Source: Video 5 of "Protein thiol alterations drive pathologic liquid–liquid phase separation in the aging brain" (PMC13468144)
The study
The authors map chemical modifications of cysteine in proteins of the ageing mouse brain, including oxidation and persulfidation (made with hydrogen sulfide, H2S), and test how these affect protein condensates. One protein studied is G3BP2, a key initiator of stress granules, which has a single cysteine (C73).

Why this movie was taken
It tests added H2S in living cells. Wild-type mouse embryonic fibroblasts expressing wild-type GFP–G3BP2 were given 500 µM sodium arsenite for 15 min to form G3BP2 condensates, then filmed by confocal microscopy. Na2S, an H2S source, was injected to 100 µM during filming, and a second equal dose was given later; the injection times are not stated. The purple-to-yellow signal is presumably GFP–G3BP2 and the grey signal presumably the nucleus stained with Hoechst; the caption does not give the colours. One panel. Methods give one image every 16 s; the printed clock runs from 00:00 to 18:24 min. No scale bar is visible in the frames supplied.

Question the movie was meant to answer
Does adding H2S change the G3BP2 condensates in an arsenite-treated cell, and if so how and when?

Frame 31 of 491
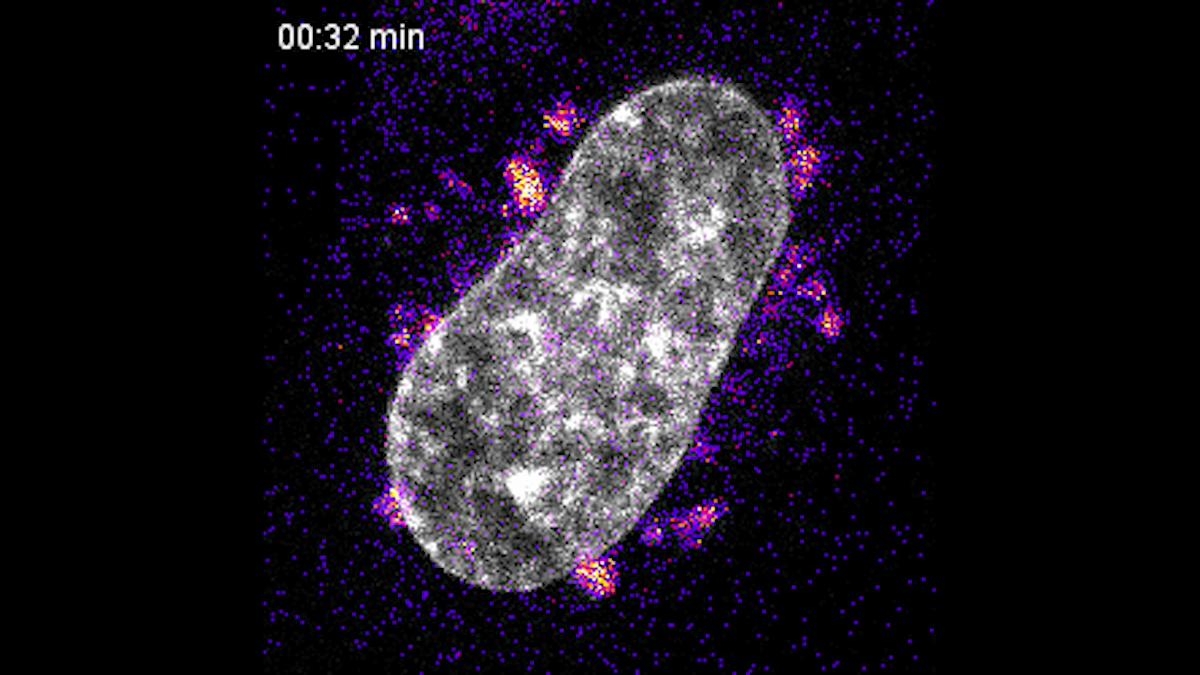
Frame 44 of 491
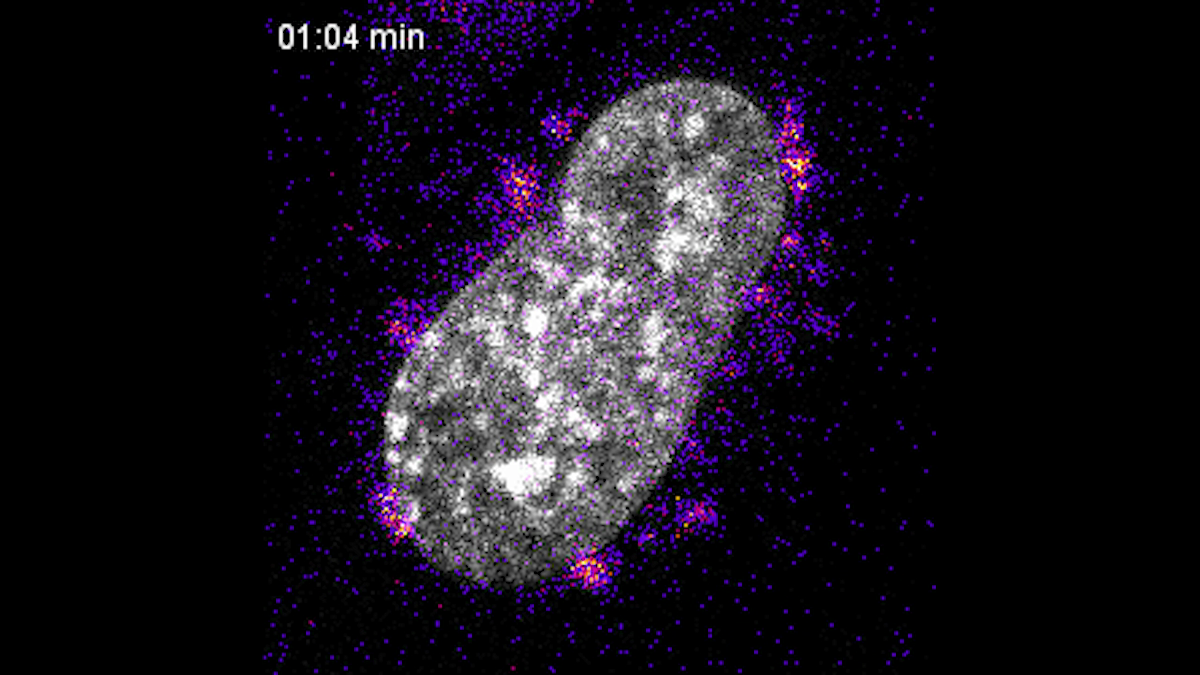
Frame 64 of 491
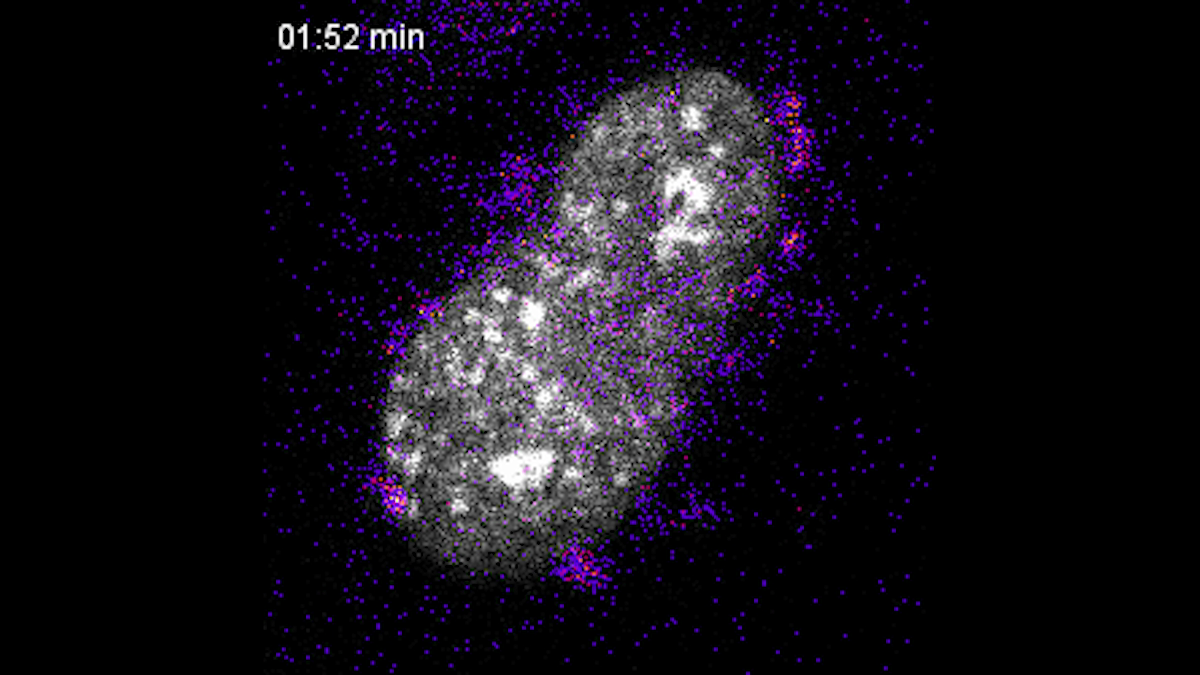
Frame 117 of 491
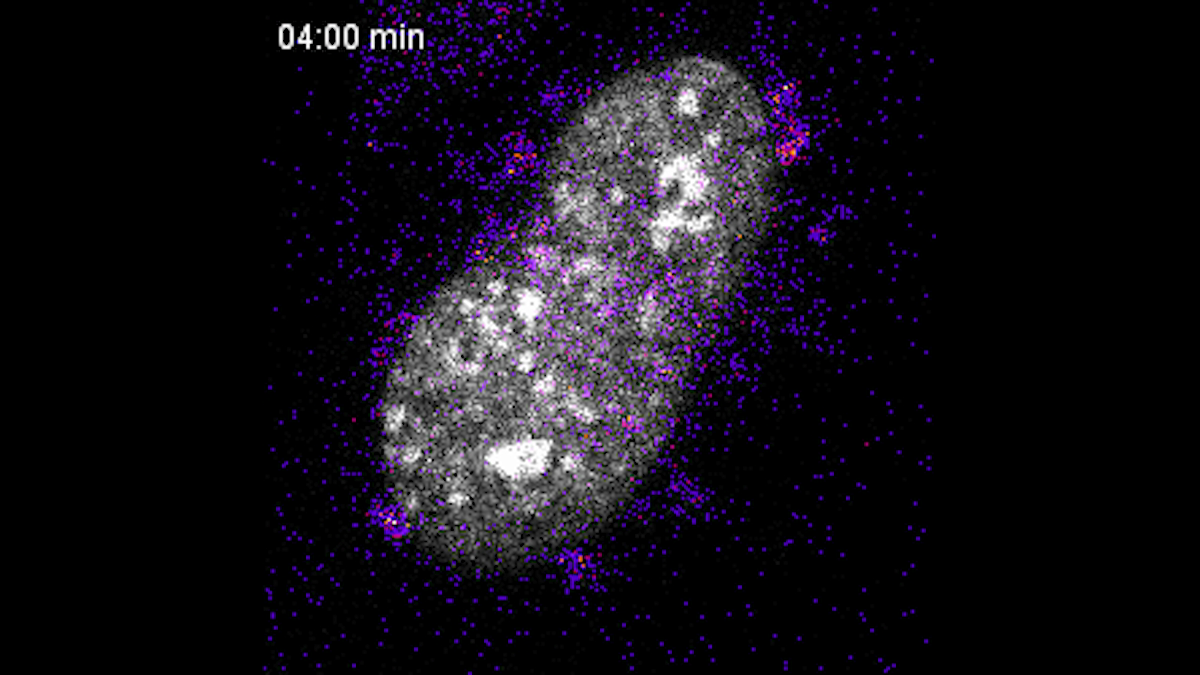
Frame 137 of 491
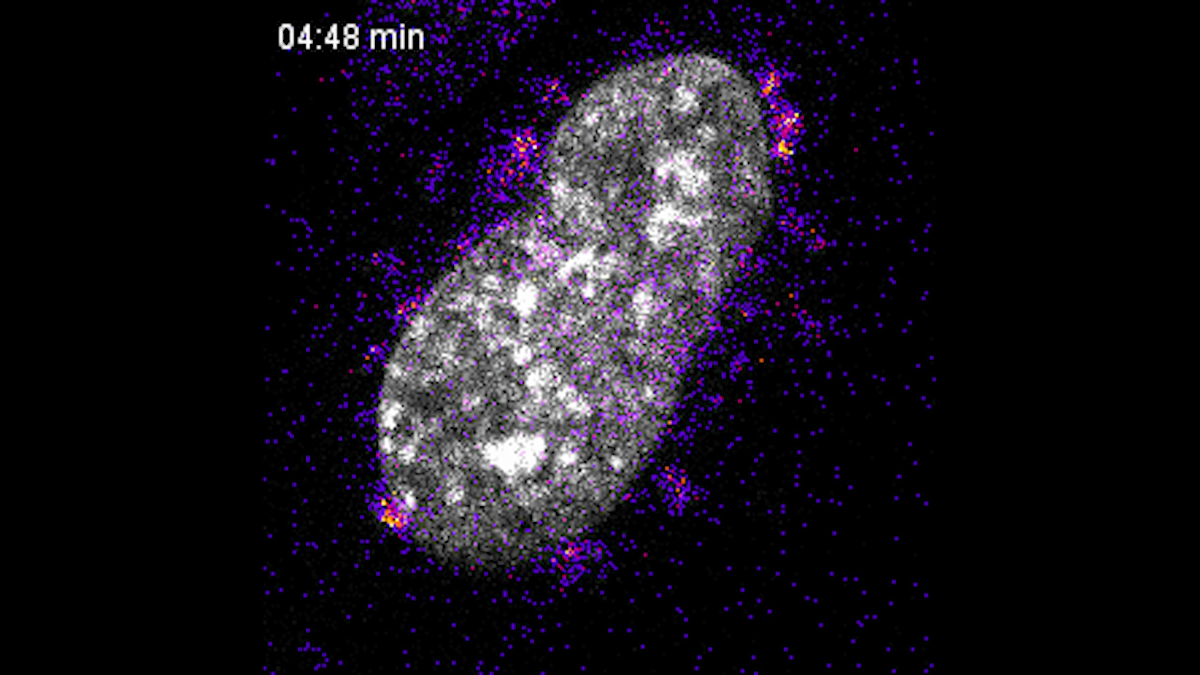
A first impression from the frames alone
Condensates dim and partly recover after each H2S dose, with similar timing but a deeper second dip. Frames: after each title card the condensates are first present or brighter (frames 31, 247), then fade within about a minute. They reach a low at about 02:56 and 11:12, and foci return near their old sites by 04:48 and 13:20. The second dip is deeper and its recovery less complete. Established knowledge: stress-granule G3BP exchanges quickly and H2S is lost from open medium, so a reversible pulse effect is feasible. Inference: persulfidation of C73 could transiently weaken the G3BP2 network. The nuclear rim blurs and sharpens in step, so movement of the section explains much of the change and true dissolution is not shown.

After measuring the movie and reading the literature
Focus shift accompanies apparent condensate dissolution after H2S
In the one normal cell filmed, the glowing granules fade and return after each of two H2S doses, but the nucleus slips into a different optical slice and back at the same moments, so this movie cannot show that H2S dissolved them and focus probably explains most of the change.

Two tests that would settle this, a z-stack through the doses and a buffer-only injection, are not in the files. The evidence comes from one wild-type cell with two doses and one C73S cell with two doses.

The observation holds in 2 of 2 doses. Spot signal falls to 9% and then 2% of its post-card level and recovers to 58% and 53%; ring GFP, less threshold-dependent, falls to 49% and 42%.

The nucleus changes in the same way both times. Its edge gradient falls to 39% and 36%, Hoechst signal to 74%, its outline shrinks and its chromatin becomes that of another slice; the two dips resemble each other (0.80) more than the sharp 0:32 frame (0.42, 0.29). A change of optical plane is therefore seen, not guessed.

How much of the dimming it explains is inferred. With plane and time in the model no post-dose effect on ring GFP remains (-2.91 without, +0.09 +/- 0.23 with), and condensates follow nuclear sharpness late in the movie with no new dose (r 0.81). But plane and dose move together, so I calibrated on undosed frames alone. By rim or chromatin pattern, plane then accounts for 61-105% of the ring dip, 36-75% of the log spot dip and 33-56% of the total GFP dip; the Hoechst proxy gives 89-288%. These are extrapolations and the proxies disagree. Ring and spot slopes between 5 and 8 min are also lower than in the dips. I therefore put 0.7, not higher, on plane shift explaining more than half.

Diffuse GFP does not gain what the foci lose, although clipping of weak signal in the display could hide this. At matched planes recovering frames are mostly dimmer than falling frames; bleaching, slow loss or partial real dissolution could do this.

The paper describes the cycle as dissolution, re-formation and a second complete dissolution, with C73S as the negative control. In the C73S movie there is no dip, but both nuclei tracked still correlate 0.94 with their pre-excursion image two minutes after card 2, so that cell did not undergo the same plane shift and cannot rule it out. Fig. 5d shows a different WT cell (stated n = 3) without a time trace and could not be tested for focus. Extended Data Figs 9 and 10 do not show this experiment.

Conclusion: the fading is real in the pixels, but this movie alone does not demonstrate dissolution. Whether injection caused the plane shift, and whether persulfidation contributes, is untested here. The paper's in vitro and fixed-cell evidence is not affected.

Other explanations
1) Reversible dissolution by H2S through C73 persulfidation as the main cause (the paper's reading): about 0.2. For: timing follows the cards in 2 of 2 doses; 0 of 2 doses dip in the C73S cell; in vitro TNB-condensates dissolve; undosed calibration leaves part of the spot and total-GFP dips unexplained. Against: no post-dose term remains after plane correction; diffuse GFP does not rise. C73 persulfidation itself is not observed in this movie.
2) Cell or nucleus changing height or shape on dosing: would give the same pictures; not separable from stage or focus drift, so counted within the main explanation.
3) Photobleaching alone: rejected for the dips because they reverse; possible for the slow decline.
4) Display scaling or laser dimming alone: does not explain the altered chromatin pattern. A one-frame global dimming does follow card 1 in Video 6 (Hoechst 44.5 to 27.3, then 47.0).
5) Splice or repeated frames: not noticed; only clock steps missing at the cards.

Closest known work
PMC13468144 (source, opened): same fade-return-fade cycle, read as dissolution and re-formation. What is left as new is only that the nucleus changes plane in step. PMC5943362 (opened in passages): thermal drift defocuses cells in time-lapse; same general artefact, but yeast bright-field and no dosing or condensates. Abstracts only: PMC10022679 (axial drift is common), PMC10824102 (G3BP small-molecule inhibitors; different agent), PMC13329889 (G3BP2 SUMOylation promotes disassembly; different modification). Searches for H2S-driven granule dissolution gave only the source as a direct match.

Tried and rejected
Plane-matched limbs to reveal dissolution: a difference exists but a time trend absorbs it. Gain in diffuse cytoplasm: not seen. Video 6 as a clean negative: not focus-matched. A first registration suggested its neighbour nucleus changed greatly after dose 2 (correlation down to -0.06); tracking each nucleus separately showed this was a registration fault, with both nuclei at 0.94 two minutes after card 2. After card 1 they were at 0.95 and 0.83 near 2.5 min, and drifted slowly to 0.73 and 0.60 by 7 min. Injections moved the Video 6 field sideways by about 29 and 49 px. Fixed-site intensities depend on the frame that defines the sites and were not used. Sites return nearer than chance after cycle 1 (median 25 versus 38 px, p 0.014), but several of 18 do not match: weak support. Checks stopped with errors; rerun as a check.

